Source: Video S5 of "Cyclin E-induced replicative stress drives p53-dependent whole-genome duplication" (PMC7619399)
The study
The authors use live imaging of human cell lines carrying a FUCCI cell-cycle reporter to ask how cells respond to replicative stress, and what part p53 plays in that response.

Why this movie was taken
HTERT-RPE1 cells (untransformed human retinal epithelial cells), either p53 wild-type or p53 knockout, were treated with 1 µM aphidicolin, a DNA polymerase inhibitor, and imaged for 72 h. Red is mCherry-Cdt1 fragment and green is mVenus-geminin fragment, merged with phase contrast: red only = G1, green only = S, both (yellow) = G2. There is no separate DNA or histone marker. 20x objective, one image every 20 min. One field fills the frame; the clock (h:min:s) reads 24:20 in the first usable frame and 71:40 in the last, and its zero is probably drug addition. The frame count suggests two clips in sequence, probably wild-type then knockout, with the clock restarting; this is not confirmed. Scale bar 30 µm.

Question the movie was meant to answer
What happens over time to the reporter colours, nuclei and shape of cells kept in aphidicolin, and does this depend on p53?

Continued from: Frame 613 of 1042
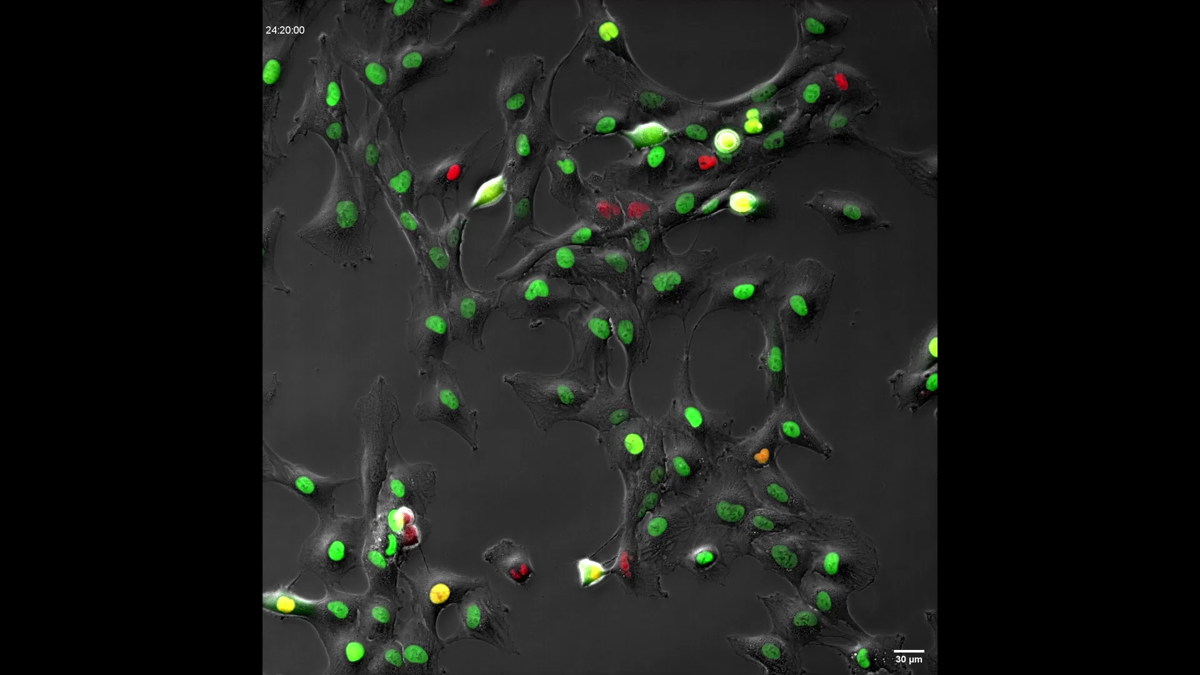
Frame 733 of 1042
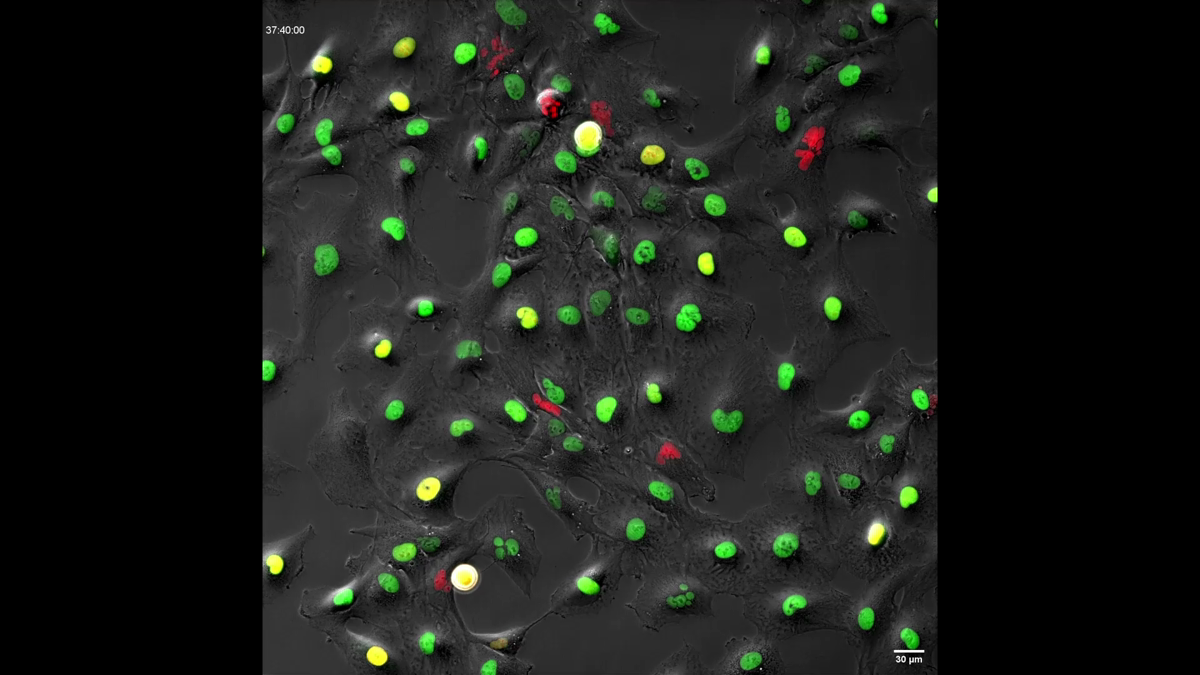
Knockout cells are escaping the replication block into mitosis, and the result varies from division into two to prolonged arrest and failure. At least four divide early. The bright cell with two Cdt1-rich masses at 24 h separates into two Cdt1-only nuclei by 25 h. Another is round at 24:40, pinched into two bodies at 25:00, and its two daughters move apart with compact Cdt1-only nuclei. A third splits by 25:20 into daughters with fragmented nuclei. A fourth floods with reporter at 31:40 and becomes two bodies by 32:40, giving irregular nuclei. Geminin disappears within 20-40 min of each split, as expected of APC/C at anaphase.

Others stall. One cell round from 24:40 stays round for about 8 h, becomes Cdt1-rich at 33 h and flattens around a single fragmented nucleus; another pinches into three lobes at 26 h and ends in fragments. Under-replicated chromosomes probably keep the spindle checkpoint active, and loss of geminin at these exits also fits APC/C, by slippage or failed segregation.

Damaged cells also continue cycling. The fragmented Cdt1-positive nucleus seen at 24 h fades, then its separate lobes carry geminin by 31 h, so it probably re-entered S phase, a step p53-p21 would be expected to block. Most nuclei remain geminin-positive.

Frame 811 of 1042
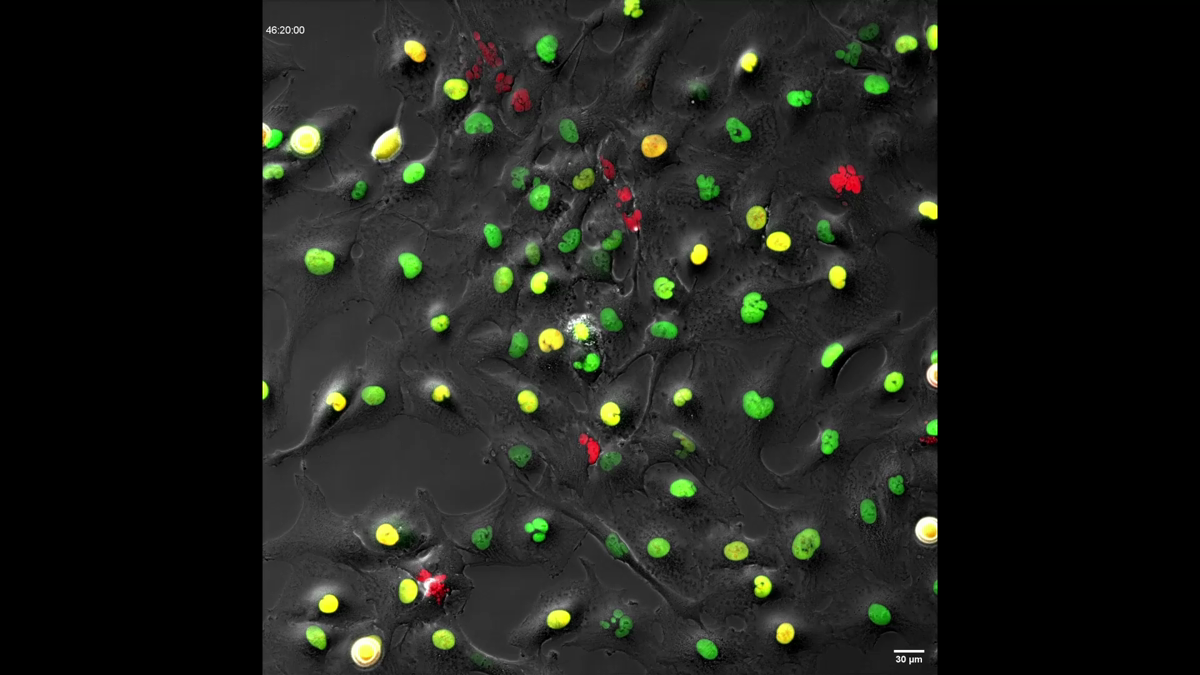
Without p53, cells are moving from S phase into a G2-like state and on into mitosis, just when wild-type cells were starting to withdraw. Many geminin-only nuclei have added Cdt1 while keeping geminin: double-positive cells rise from about 15 to 40. CRL4-Cdt2 activity is therefore probably falling without early APC/C activation. One double-positive cell retracts at 43 h, floods with reporter at 43:20 and is round by 43:40, supporting this state as a source of mitoses. I see no clear oval nucleus turning Cdt1-only, which supports a p53-dependent withdrawal.

These mitoses stall, then fail. One cell already round at 37:40 stays round to 45 h, then flattens with a ragged Cdt1-only nucleus by 46 h, as expected if damaged chromosomes delay spindle-checkpoint release. Another leaves at about 39:20, with fragments by 41 h.

A misshapen Cdt1-only nucleus regains geminin and loses most Cdt1 between 43 and 46 h. It is one of the two daughters of the division seen at 32:40, so it entered S phase about 11 h after birth. A newly compact, speckled, blebbed-looking cell is probably dying, though death remains uncommon.

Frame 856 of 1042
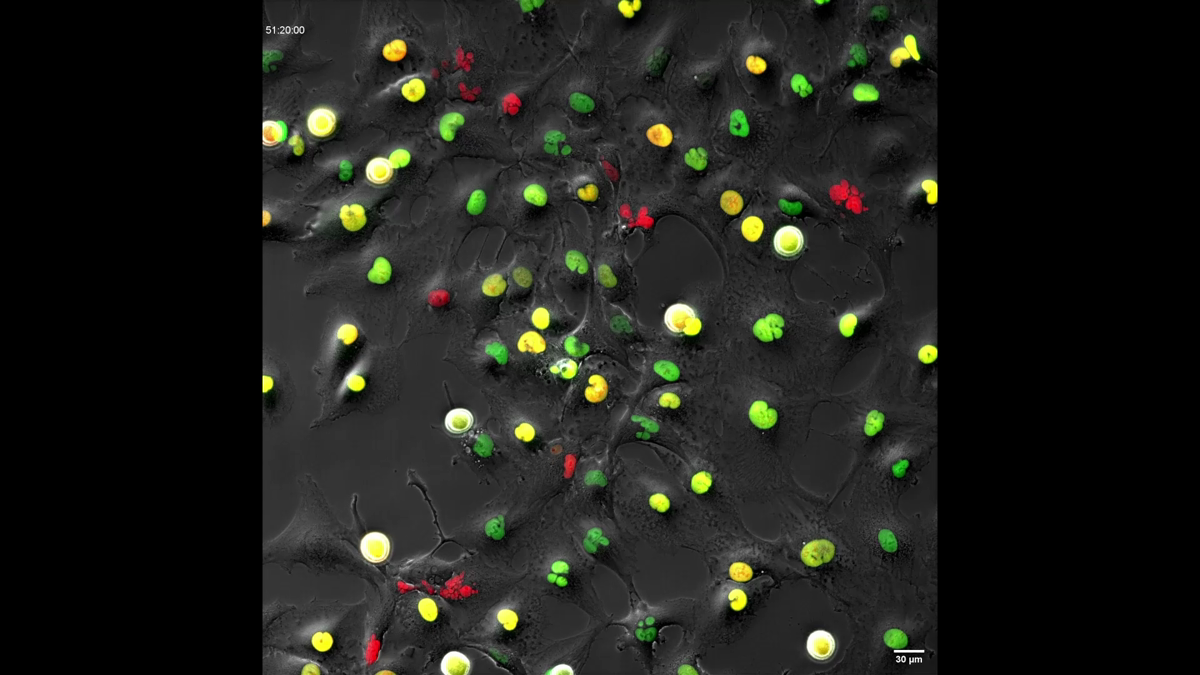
Knockout cells are now entering mitosis faster than they leave it, so rounded cells rise from about half a dozen to about ten. One double-positive cell shows the entry step: at 49:40 its reporters spread through the still partly flat cell, as expected at nuclear envelope breakdown, and by 50:40 it is round. Two others round up by about 47-48 h and remain so at 51:20, still carrying both reporters, consistent with spindle-checkpoint arrest and APC/C not yet degrading geminin. The exit is again defective: a cell round at 46:20 is irregular and Cdt1-rich an hour later, then spreads with an elongated, ragged Cdt1-only nucleus.

One exception shows that withdrawal does not always need p53. A double-positive cell contracts partly, then loses geminin between about 49:20 and 50:40. The same bilobed nucleus stays intact and never disperses its reporters in any 20-min image, so slippage through mitosis is unlikely and this is probably p53-independent geminin loss. The blebbed cell has shrunk to bright remnants, supporting death.

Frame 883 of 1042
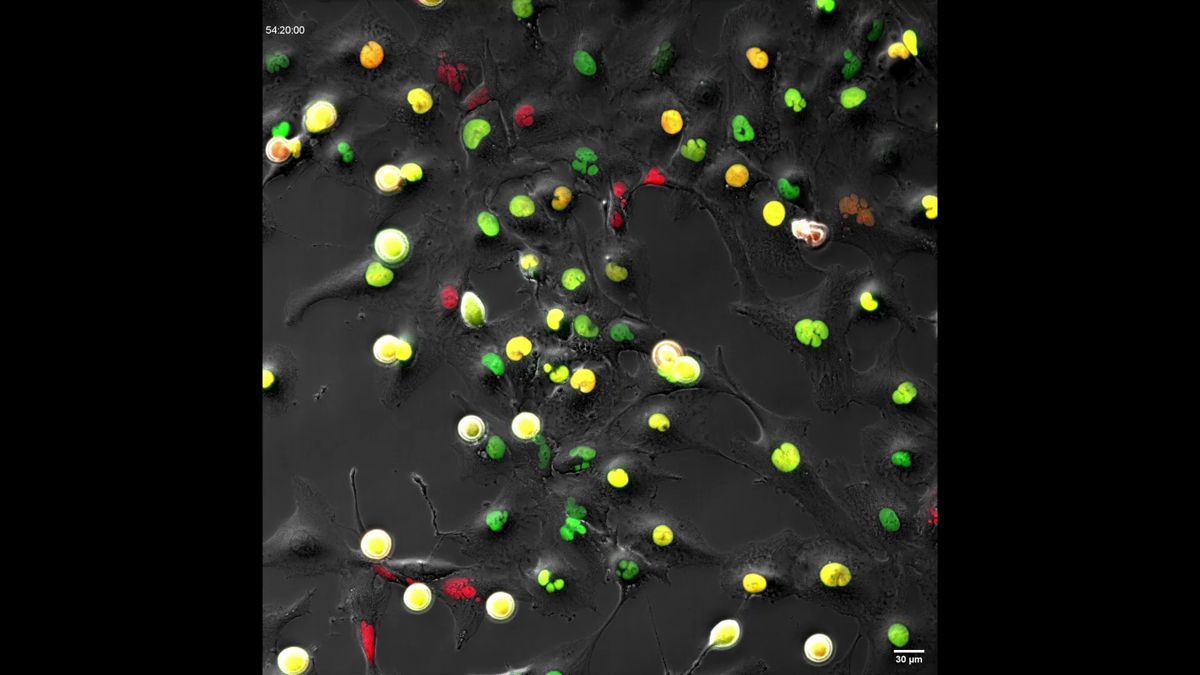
The knockout cells enter mitosis in a burst and pile up there. About nine double-positive cells round up within 3 h, while only one exit is clear, so the rounded population grows from about ten to about seventeen. Entry is fast: in several cells reporter spreads through a still-flat body and the cell is contracted or round within 20-40 min, a CDK1-like switch with nuclear envelope breakdown. In two, geminin fills the cell while Cdt1 stays more concentrated, perhaps because it is retained longer. One entering nucleus was already lobed, so damaged cells can probably attempt mitosis again.

Exit remains slow and defective. A cell round since before 51:20 becomes irregular and Cdt1-rich at 54:20, as expected when APC/C finally destroys geminin.

Re-entry into S phase is followed directly again: an elongated Cdt1-only nucleus loses Cdt1 from 52:00 and is geminin-only by 54:00. It is the sister of the nucleus that re-entered at 43-46 h, both born at 32:40, so sister cells can spend very different times, about 11 and 20 h, in G1. Wild-type cells at this time were losing geminin undivided, so p53 loss probably leaves both barriers open.

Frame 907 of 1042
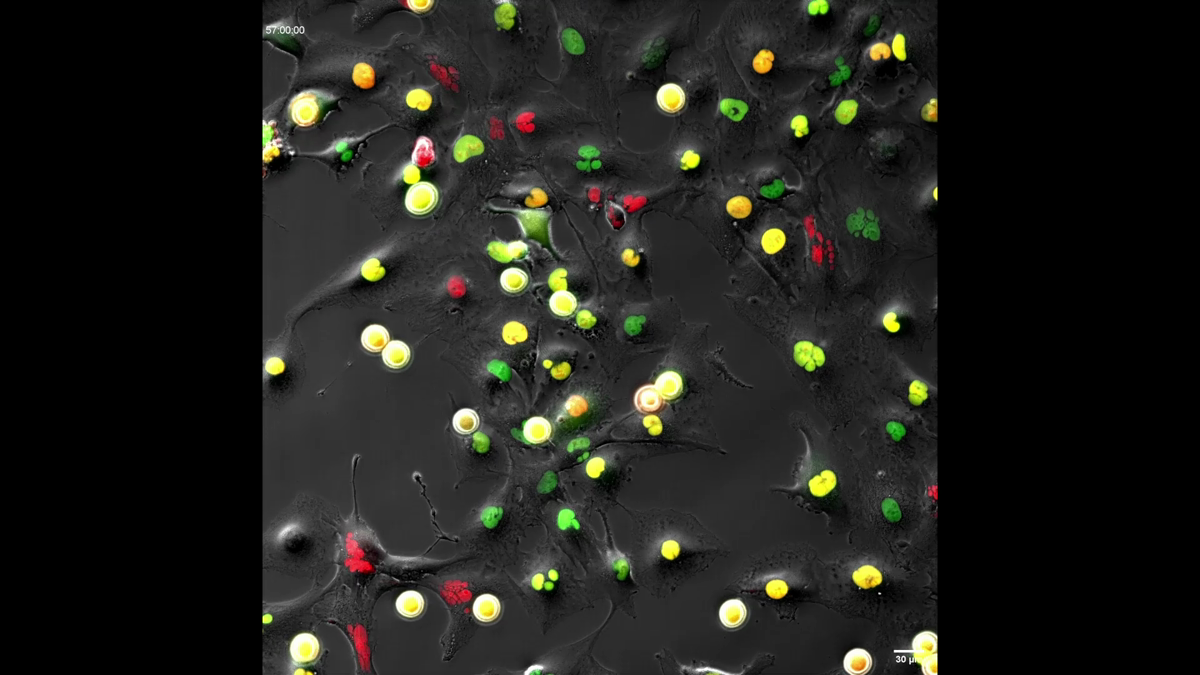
Mitotic entry still outpaces exit, but exits are now clearer, so the rounded pool grows only slightly, to about twenty. Four double-positive cells show reporter spreading or a contracted body, and three of them are round by 57:00. In at least two entering cells geminin fills the cytoplasm while Cdt1 stays concentrated, perhaps because Cdt1 remains chromatin-associated.

Exit runs in a consistent order. One round cell becomes Cdt1-rich by 56:00, flattens by 56:40 and has a ragged Cdt1-only nucleus at 57:00, so geminin loss precedes respreading, as expected once APC/C is active and CDK1 falls. A second turns Cdt1-only while still contracted. The cell that was exiting at 54:20 has spread with many nuclear fragments and no second daughter, favouring slippage or failed segregation.

The fragmented nucleus left by the eight-hour mitosis that ended at 33 h loses its Cdt1 and becomes geminin-only by about 55:40. After some 20 h in a G1-like state it has entered S phase with its lobes still separate, so neither a prolonged mitosis nor gross nuclear damage bars replication here. One Cdt1-rich round cell at the edge turns blebbed and speckled, probably dying.

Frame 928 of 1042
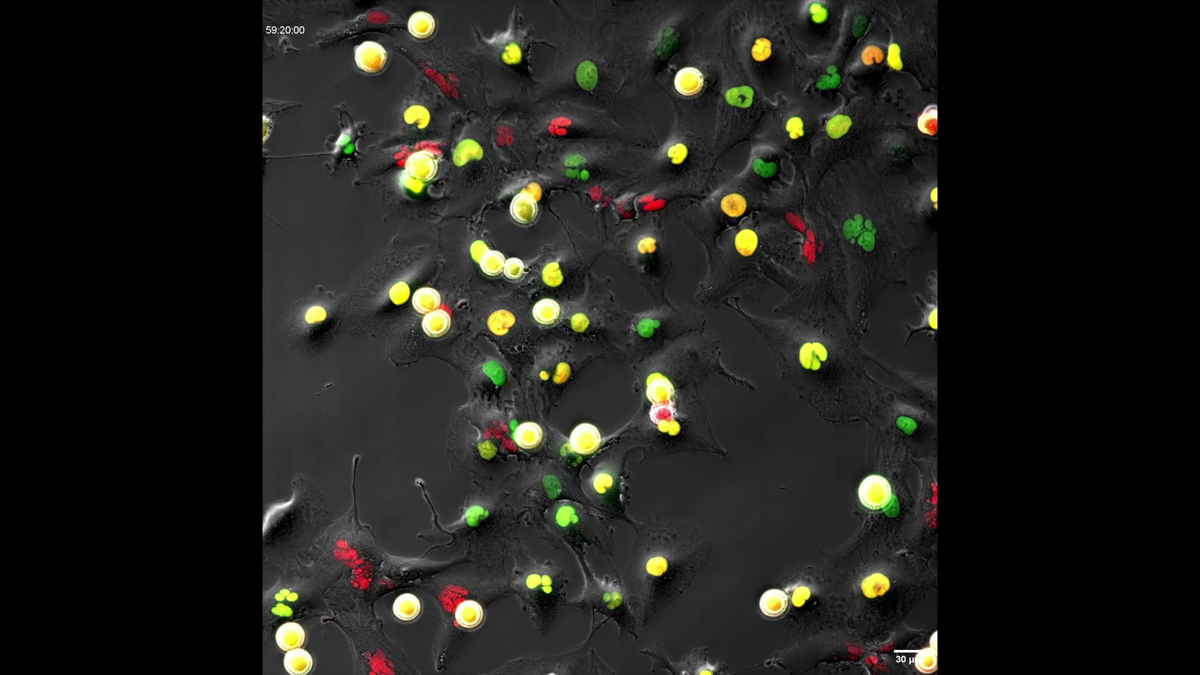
Mitotic exit is catching up with entry, so the rounded pool holds at about twenty even though both fluxes are high. At least three double-positive cells enter by the same fast route, reporter flooding a still-flat body and the cell rounding within about 20-40 min. One had a clearly bilobed nucleus at 57:00, yet is round by 58:40, strengthening the idea that damaged cells can still switch on CDK1 and attempt mitosis.

Three exits end in damaged G1-like cells. One round cell turns Cdt1-only by 58:40 and has scattered nuclear fragments at 59:20. The cell that was Cdt1-only while contracted at 57:00 spreads with a ragged nucleus, and another near the field edge does the same by about 59 h. None forms a clear pair of daughters, so slippage or failed segregation remains likelier than clean anaphase.

Another Cdt1-rich cell blebs at 58:00 and is small and compact at 59:20, so it may be dying or still exiting.

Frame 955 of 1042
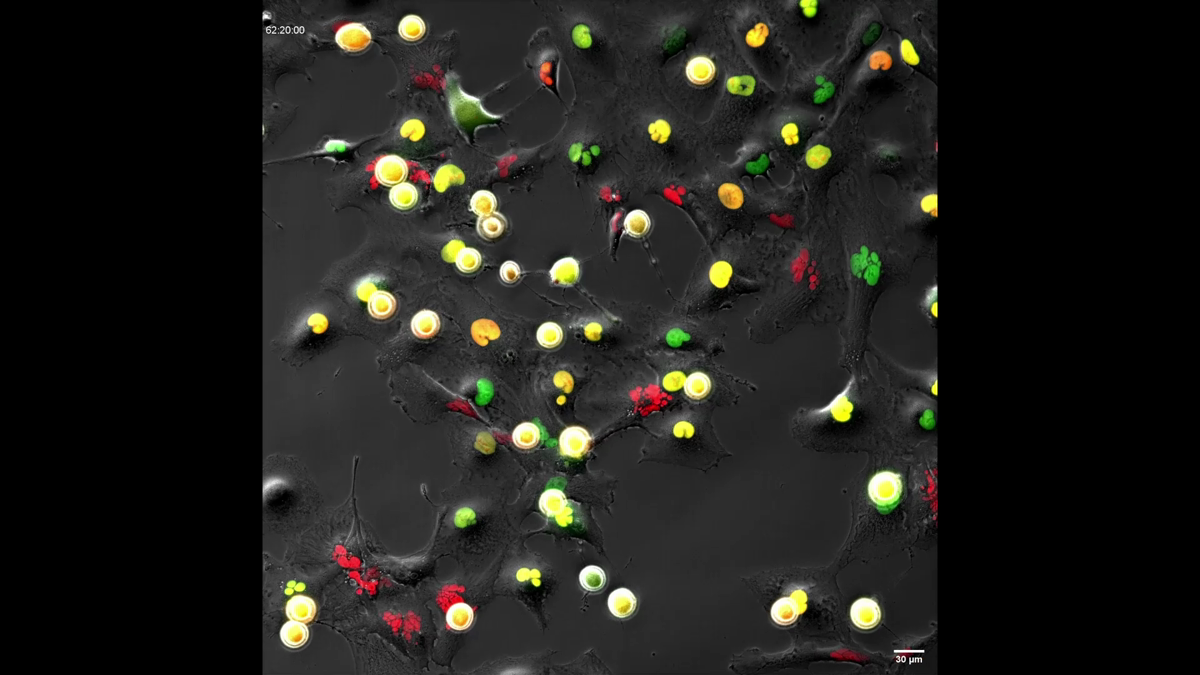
Entry into mitosis has pulled ahead again, so the knockout cells' rounded pool grows from about twenty to about twenty-five. Roughly eight cells enter. Most round up within 20-40 min of reporter filling the body, but one lobed nucleus lets geminin into the cytoplasm from about 60:00, keeps Cdt1 concentrated, and rounds only by 62:00. This probably reflects partial envelope leakage or weak, delayed CDK1 activation in a damaged cell.

Two exits are clear. One round cell becomes Cdt1-rich at 60:40, pinches into a dumbbell with two Cdt1-only masses at 61:00, and has respread by 62:20 with two fragment clusters lying side by side. That is closer to an attempted, damaging segregation than to simple slippage, although cytokinesis may not have finished. A blebbed Cdt1-rich cell, probably the one whose fate I left open, flattens into a similarly fragmented state without a visible daughter pair, so blebbing here marked exit rather than death.

A third, small round cell dims toward Cdt1 without respreading, and could be exiting or dying. Many other round cells persist throughout, consistent with a prolonged spindle-checkpoint delay.

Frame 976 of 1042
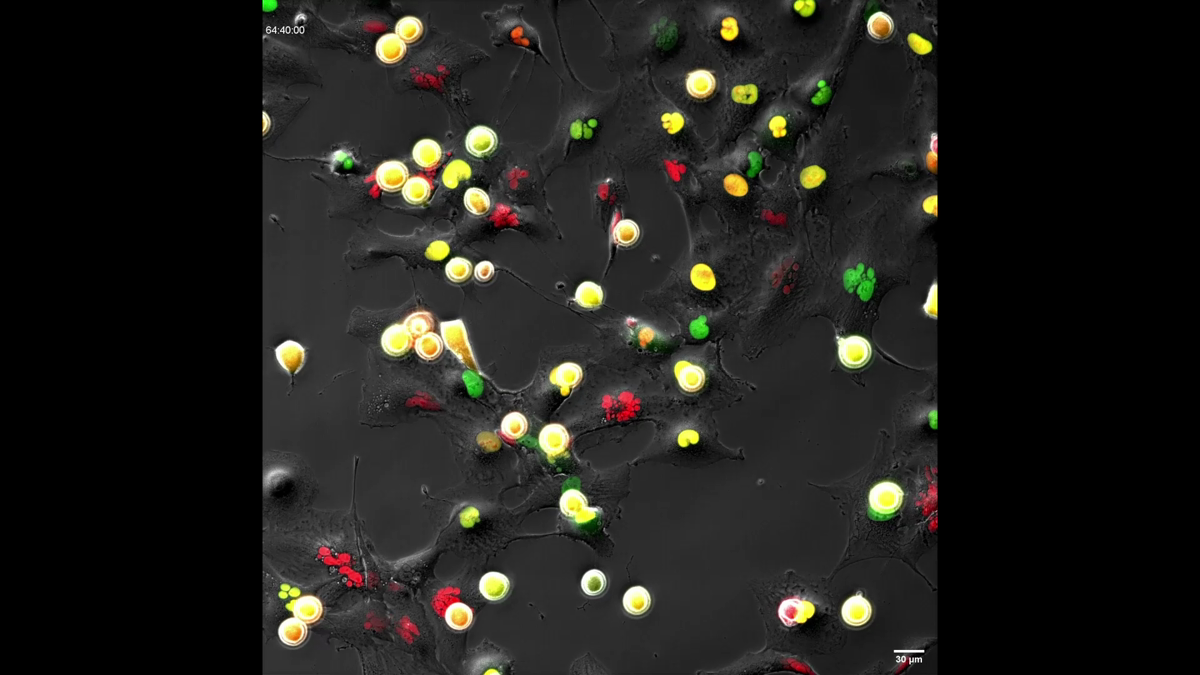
Mitotic entry accelerates without p53, and exit lags further: about eight knockout cells enter but only two exits are clear, so the rounded pool rises from about twenty-five to just over thirty. Entry stays abrupt: a lobed, double-positive nucleus is intact at 64:00, its reporters fill a still-flat cell at 64:20, and that cell is contracting at 64:40, consistent with envelope breakdown on CDK1 activation. One entering cell is geminin-rich with little Cdt1, perhaps reaching mitosis before completing the G2-like transition. Another slowly leaks geminin into its cytoplasm while Cdt1 stays concentrated, and has not rounded.

One long-rounded cell loses geminin by 64:00, blebs, then flattens around a single fragmented Cdt1-only nucleus within 40 min. A second is Cdt1-rich and blebbed but still contracted. Neither yields a daughter pair, again favouring slippage or failed segregation.

The small round cell remains shrunken without respreading, making death likelier. A fragmented G1-like nucleus is fading in Cdt1, possibly starting S phase, though no geminin is visible yet.

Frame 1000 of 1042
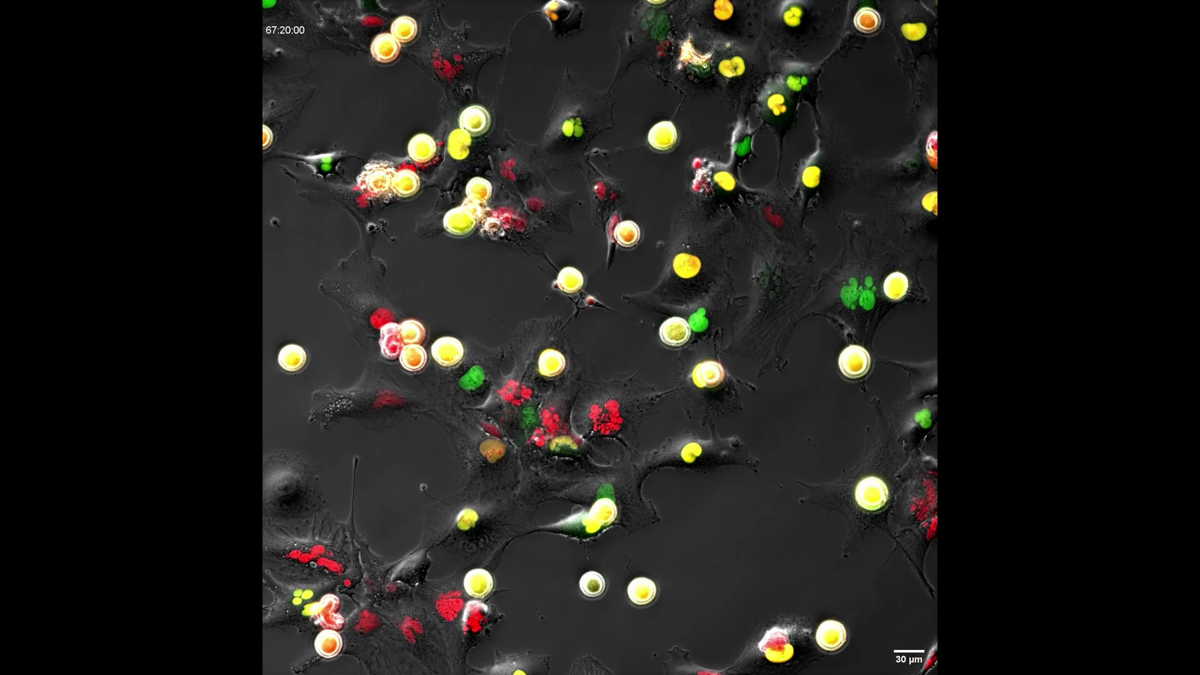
Death now joins failed mitosis as a major outcome without p53. One round, double-positive cell bursts into blebs by 65:20, scatters debris by 66:00 and shrinks to a bright remnant without first losing geminin, consistent with apoptosis during prolonged mitosis. A flat cell with a ragged Cdt1-only nucleus also contracts and blebs by 65:20 but never respreads, so exit does not guarantee survival. Another round cell is speckled by 67:20, and the shrunken cell I suspected was dying now looks fragmented. p53 is evidently not required for this death.

About five cells enter mitosis, including the slow geminin leaker, round by 65:40, so leakage preceded full mitotic commitment. Exit and death now balance entry, holding the rounded pool near thirty. Two neighbours become Cdt1-only and blebbed by 65:40, then flatten with fragmented nuclei and no clear daughter pairs; at least two more turn Cdt1-only while still contracted. The fading fragmented G1-like nucleus has almost lost Cdt1 and may show faint geminin, tentatively supporting S-phase re-entry.

